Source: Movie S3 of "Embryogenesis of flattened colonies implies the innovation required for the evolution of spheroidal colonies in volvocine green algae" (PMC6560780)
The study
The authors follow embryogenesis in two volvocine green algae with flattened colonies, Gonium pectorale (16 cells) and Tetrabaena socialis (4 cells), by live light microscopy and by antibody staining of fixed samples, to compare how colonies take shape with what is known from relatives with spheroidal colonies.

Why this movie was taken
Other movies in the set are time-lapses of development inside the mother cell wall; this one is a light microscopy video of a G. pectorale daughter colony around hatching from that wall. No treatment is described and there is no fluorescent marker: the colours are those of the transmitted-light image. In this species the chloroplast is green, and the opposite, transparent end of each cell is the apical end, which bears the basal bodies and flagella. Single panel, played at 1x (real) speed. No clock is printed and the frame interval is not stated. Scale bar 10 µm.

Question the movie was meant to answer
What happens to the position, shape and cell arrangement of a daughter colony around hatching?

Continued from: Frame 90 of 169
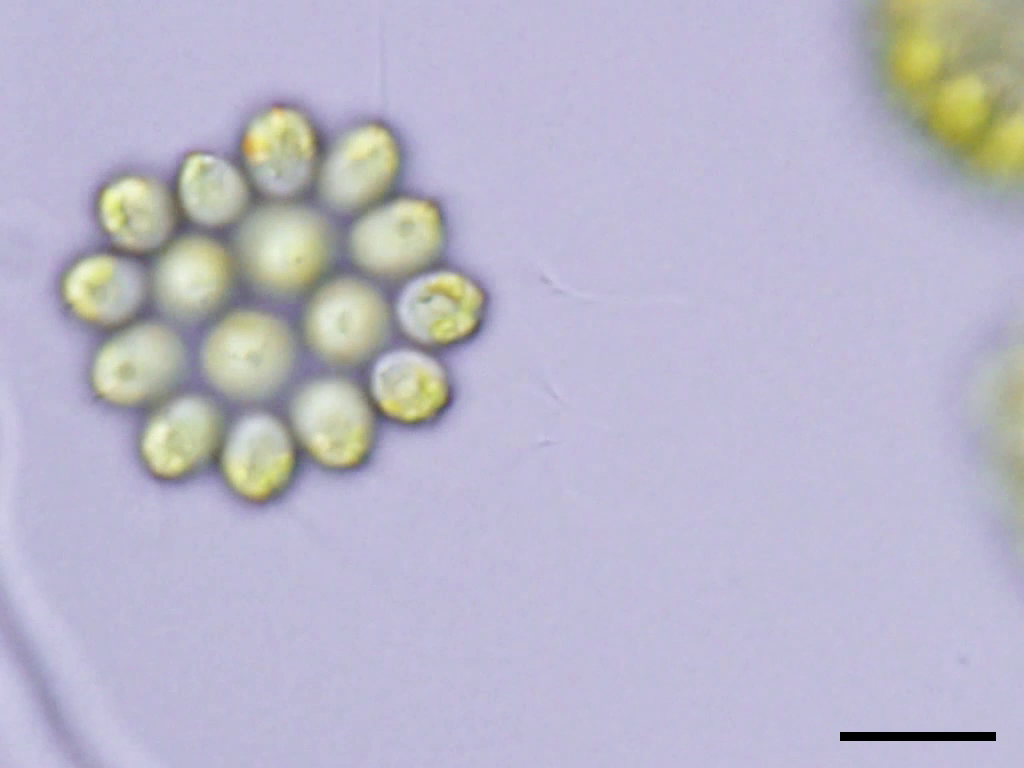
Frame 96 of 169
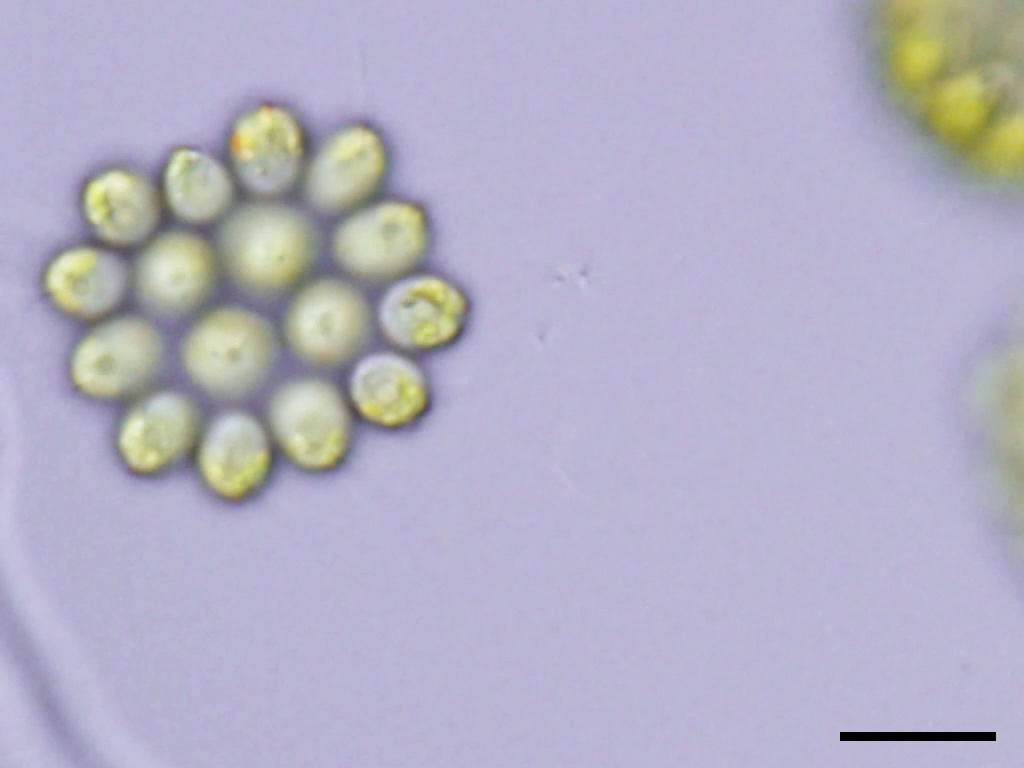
The second pulse has run down to a slow creep, and the colony now turns gently in the opposite sense. Its cells move only about 1.2 µm over six frames, roughly 0.2 µm per frame, while the eyespot side, which led the earlier swing, lags the opposite rim and gives a turn of about 2°. Because drag would stop an unpowered colony, this reversal suggests that a small thrust imbalance has shifted across the rim, though weak flow could do the same.

Flagellar activity fits that: the long line off the trailing side disappears, while a curved filament appears beside the rim opposite the eyespot, changes shape, then leaves view. Paired specks left beyond the trailing rim may be flagella cut by the focal plane, or debris.

One inner cell shows two tiny dark dots side by side near its centre, possibly paired flagellar bases, as expected if seen end-on. Neighbours, colony dimensions and inward-facing rim apices are unchanged, so there is still no detectable flattening.

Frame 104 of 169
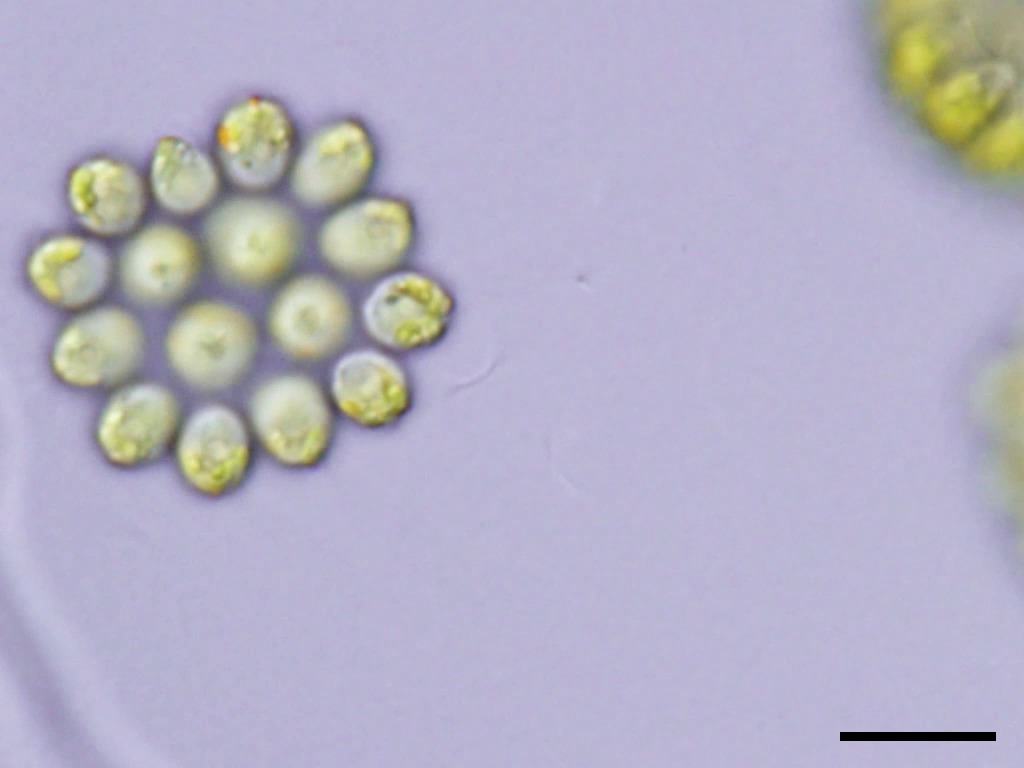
The colony keeps creeping as one linked body, driven by a weak and slightly unbalanced force. Its cells move about 1.2 µm over eight frames, slightly slower than before, at roughly 0.15 µm per frame. The eyespot side still lags the opposite rim, adding about 1–1.5° of turn in the same sense. Because drag stops an unpowered colony, some small push persists, probably from uncoordinated flagella, though slow flow is not excluded. A short curved filament, probably a flagellum, comes into view beside the trailing lower rim late in the interval.

The specks beyond the trailing rim stay nearly in place as the colony moves away, and only one is now distinct. Debris therefore looks likelier than attached flagella.

Several rim cells sharpen a little, still with chloroplasts outward and clear ends inward. An inner cell shows a small V-like central mark, compatible with paired flagellar bases seen end-on. Neighbours hold and colony dimensions change by under 1%, so flattening remains undetected.

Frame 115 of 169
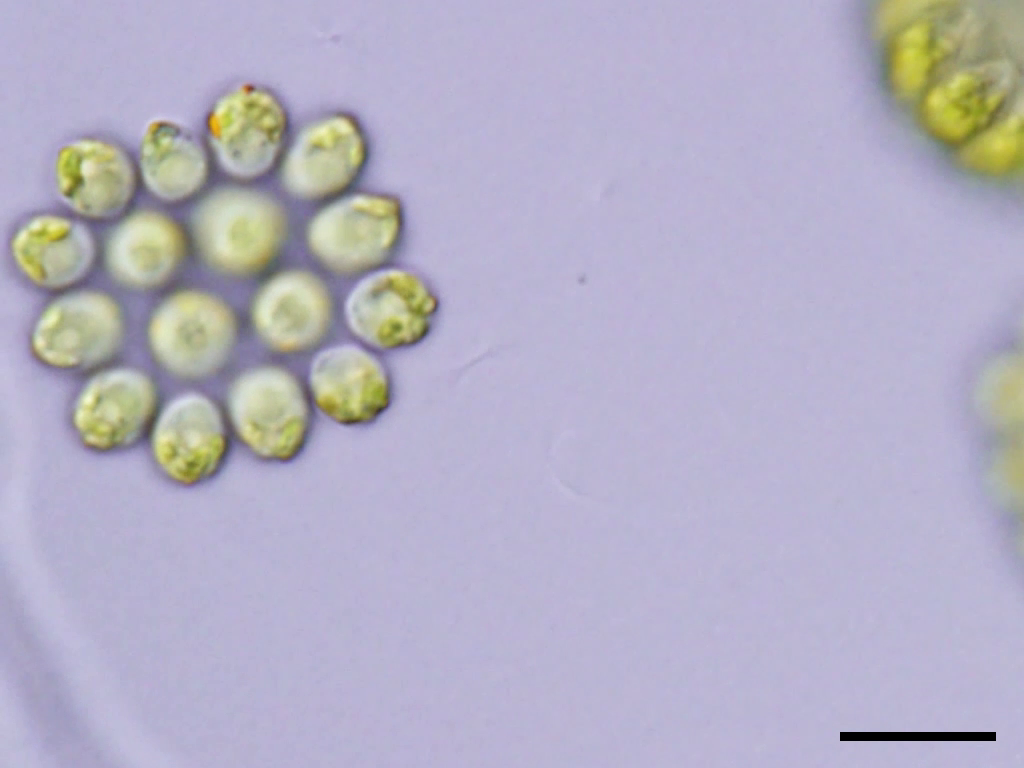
The colony is still being pushed weakly and off-centre, and more of that push now goes into turning. Its cells move about 1.2–1.3 µm over eleven frames, roughly 0.11 µm per frame, slightly slower than before, while it turns about 3° in the same sense at a somewhat faster rate. The rim opposite the eyespot cell travels about twice as far as the eyespot cell. The motion is nearly steady, so there is no new power pulse.

A filament about 10 µm long, probably a flagellum, sweeps into view beyond the lower rim and is gone a frame later, which supports continued, uncoordinated beating. The short filament I called a probable flagellum barely follows the receding rim, so its attachment is now uncertain; a focus-cut flagellum or debris would both fit.

The neighbouring colony also sharpens, so the crisper cells reflect focus. Rim chloroplasts still face outward, neighbours hold, and spans change by under 1%: no detectable flattening.

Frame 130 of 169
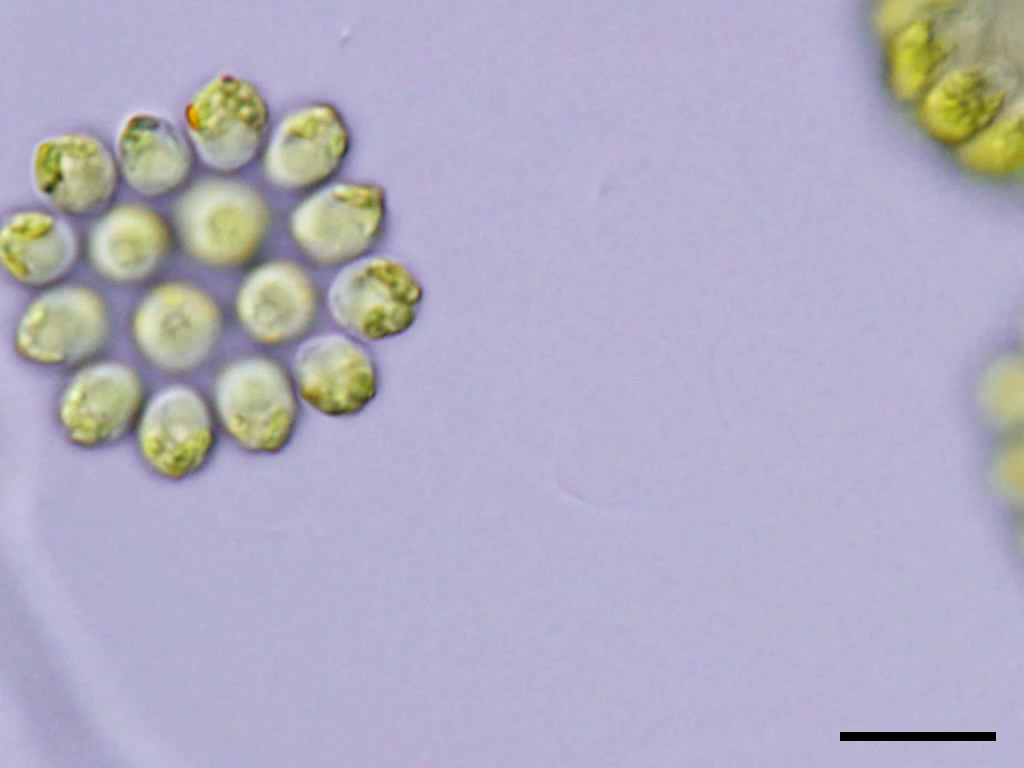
The daughter colony now rocks about its own centre more than it travels, so the net force on it is switching sides. It first continues the old turn by about half a degree or less, with the rim opposite the eyespot cell leading. The eyespot side then swings ahead by about 3–4° within a few frames, and part of that turn, about 1–2°, is undone. The cells gain only about 1.0–1.4 µm overall in fifteen frames. A steady flow would not readily reverse the turn, so uneven, intermittent flagellar beating is the likelier cause.

Fine filaments, probably flagella, appear briefly beyond the lower rim just before the swing and again late, when a nearly straight one reaches about 11 µm; another shows faintly beyond the eyespot side. The short filament of uncertain attachment stays put and then disappears, so it was probably not attached to the colony.

Neighbours hold, centre-to-centre spans change by no more than about 1–1.5%, and rim apices still face inward. The links withstand these reversals, with no clear flattening in this interval.

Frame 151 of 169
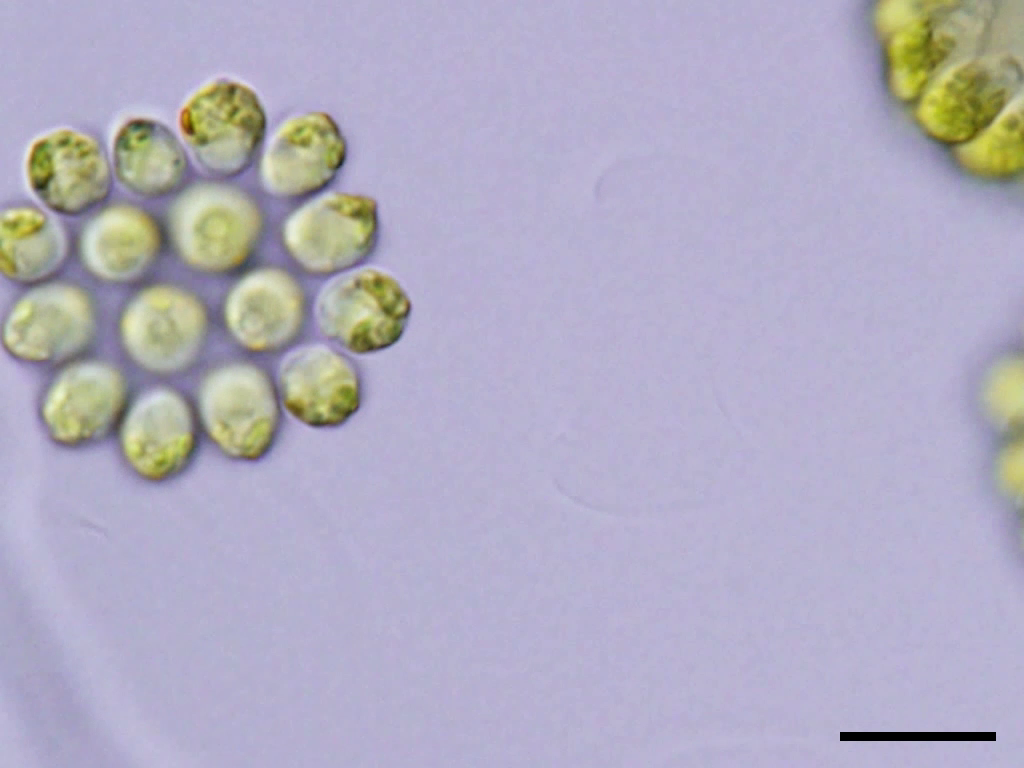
The colony's rocking reverses again, then its drive nearly fails. The rim opposite the eyespot cell leads once more, giving a turn of about 2.5°, which undoes most of the last swing. The colony's centre gains only about 0.7 µm, mostly in the first half, then almost stops, and the eyespot cell stays nearly in place. Two reversals are hard to explain by steady flow, so weak flagellar strokes whose balance shifts round the rim remain likelier. Faint filaments, probably flagella, come and go beyond the lower rim, but none produces a clear power pulse.

Well behind the colony, two faint curved lines stay fixed while it moves, in the area it has vacated. They face each other about 23 µm apart, close to a colony's width, and each curls inward at the end nearer the colony. Debris would not readily draw such a paired outline, so they are probably the emptied mother wall, coming back into view as the focus shifts; the neighbouring colonies sharpen too.

Opposite rim-cell spans change by about 1% or less, neighbours hold, and rim apices still face inward. The probable bowl shows no clear flattening in this interval.

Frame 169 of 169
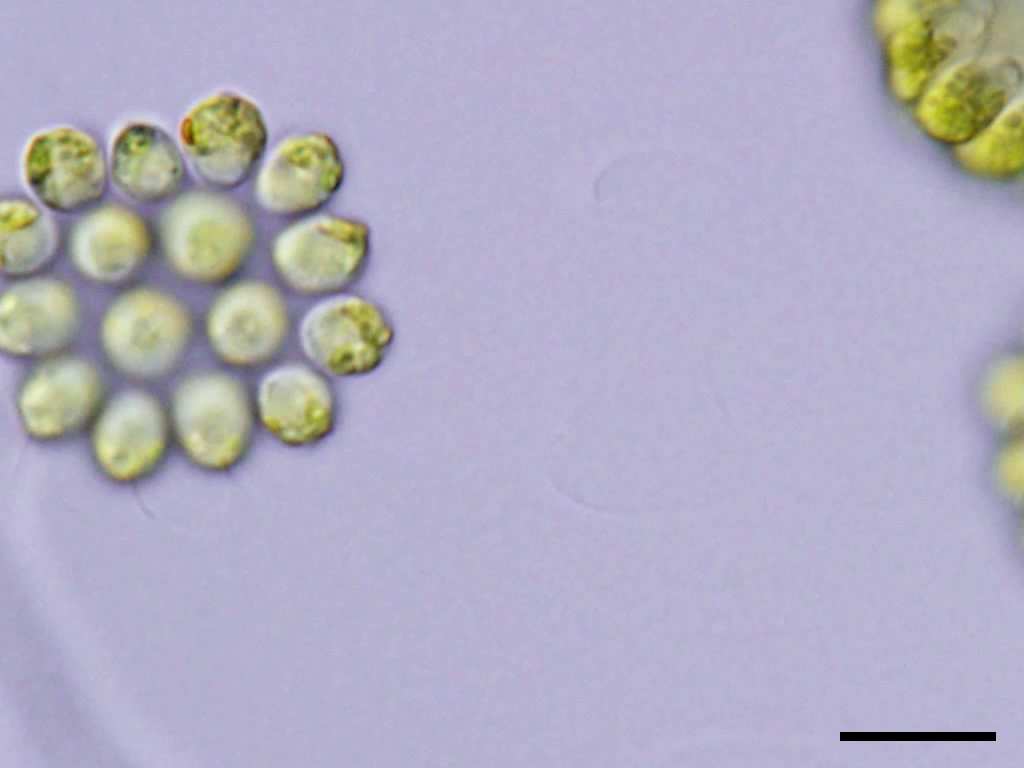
The colony is driven again after its near stall, and most of the new force goes into turning. It barely moves at first, then swings about 5–6° in the same sense as the last turn while its centre gains only about 1 µm. The rim opposite the eyespot cell travels about twice as far as the eyespot cell. Fine filaments, probably flagella, flicker beyond that faster rim during the turn, and one now projects past a rim cell's outer edge, so lopsided beating is the likeliest motor. The inner cells and lower far rim soften while the neighbouring colonies keep focus, so the colony also tilts.

Behind it, the two fixed arcs are now clearer and outline an envelope about 23 µm across. Their curled ends leave a gap of about 18 µm facing the colony's path, probably the lips of the opening in the emptied mother wall, although the tear itself was never seen forming.

Over the movie the colony's position changes greatly, but its four inner and twelve rim cells keep their places. Rim spans are steady to within about 1–2% here, yet across the direction of travel the rim is several percent wider than while the colony was still leaving the wall. Rim apices still face inward, so it probably remains a bowl, now slightly more open; one focal plane cannot measure curvature.

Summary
A *Gonium* daughter colony is sixteen polarised cells held in one sheet, so forces move it as a single body. At frame 1 the colony lies tilted and probably bowl-shaped, with rim chloroplasts outward, clear apical ends inward and a faint arc beside the near cells. The arc stays almost in place while the near cells slide several micrometres along it (frames 1 to about 50), so the colony is probably slipping out of its mother wall. It surges between frames 43 and 64, slows, then moves again. The arc fades by frame 64, partly because the focal plane shifts. From frame 81 to 87 it travels about 10–11 µm and levels out, showing four inner and twelve rim cells. From frames 87 to 169 it creeps and rocks with reversals. Net displacement is about 31–32 µm. Viscous drag prevents coasting, and changing filaments fit uneven flagellar beating better than steady flow. Neighbours never change. Late in the movie two fixed, facing arcs mark where the colony had been, probably the emptied wall with its mouth toward the colony's path. About one frame in seven repeats the one before and frame intervals are unknown, so I give no speeds in seconds.

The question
Mostly. Position is clear: the colony leaves its starting place edgewise and tilts toward face-on (frames 1, 81, 87, 169). Cell arrangement is also clear: the 4+12 layout and inward rim apices persist; a companion time-lapse shows a similar colony reaching that layout while still enclosed. Shape changes a little. Between frames 1 and 85, chords running across the direction of travel, from the two rim cells beside the eyespot cell to the opposite near rim, lengthen by roughly 5–13%, and by a few percent more up to frame 151, while chords along the line of travel hardly change. The cells at both ends are in focus at frame 1; tilt alone would need them about 8 µm apart in depth, so a slight opening of the bowl is probable. Inward apices argue against complete flattening, and one focal plane cannot measure curvature. Rupture itself was not seen, and the last arcs lie a few micrometres from the first, so the wall probably shifted or recoiled.

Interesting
1. The rim widens mainly across the travel direction, mostly from frame 43 to 85, as the colony slips from the wall. A narrow mouth may squeeze the bowl sideways and then let it relax; secretion of matrix could also spread the cells. Low to moderate confidence; fast z-stacks through hatching, or gentle wall removal, would separate opening from tilt.

2. The freed colony still points its rim apices inward, whereas other work describes the *Gonium* sheet going from concave through flat to slightly convex at inversion (PMC5062935). The adult curvature may therefore be reached after hatching. Moderate confidence for the inward apices, low for the timing; following the same colony for hours with stained basal bodies would test it.

3. The colony travels edgewise in pulses, with filaments trailing (frames 81–87) and later reversals of turning. Adults swim with propulsion normal to the plate while spinning (PMC7616084), so flagella may work here before the sheet has adult geometry or coordination. Moderate confidence in beating, low in the developmental reading; high-speed imaging with tracer beads would test it.

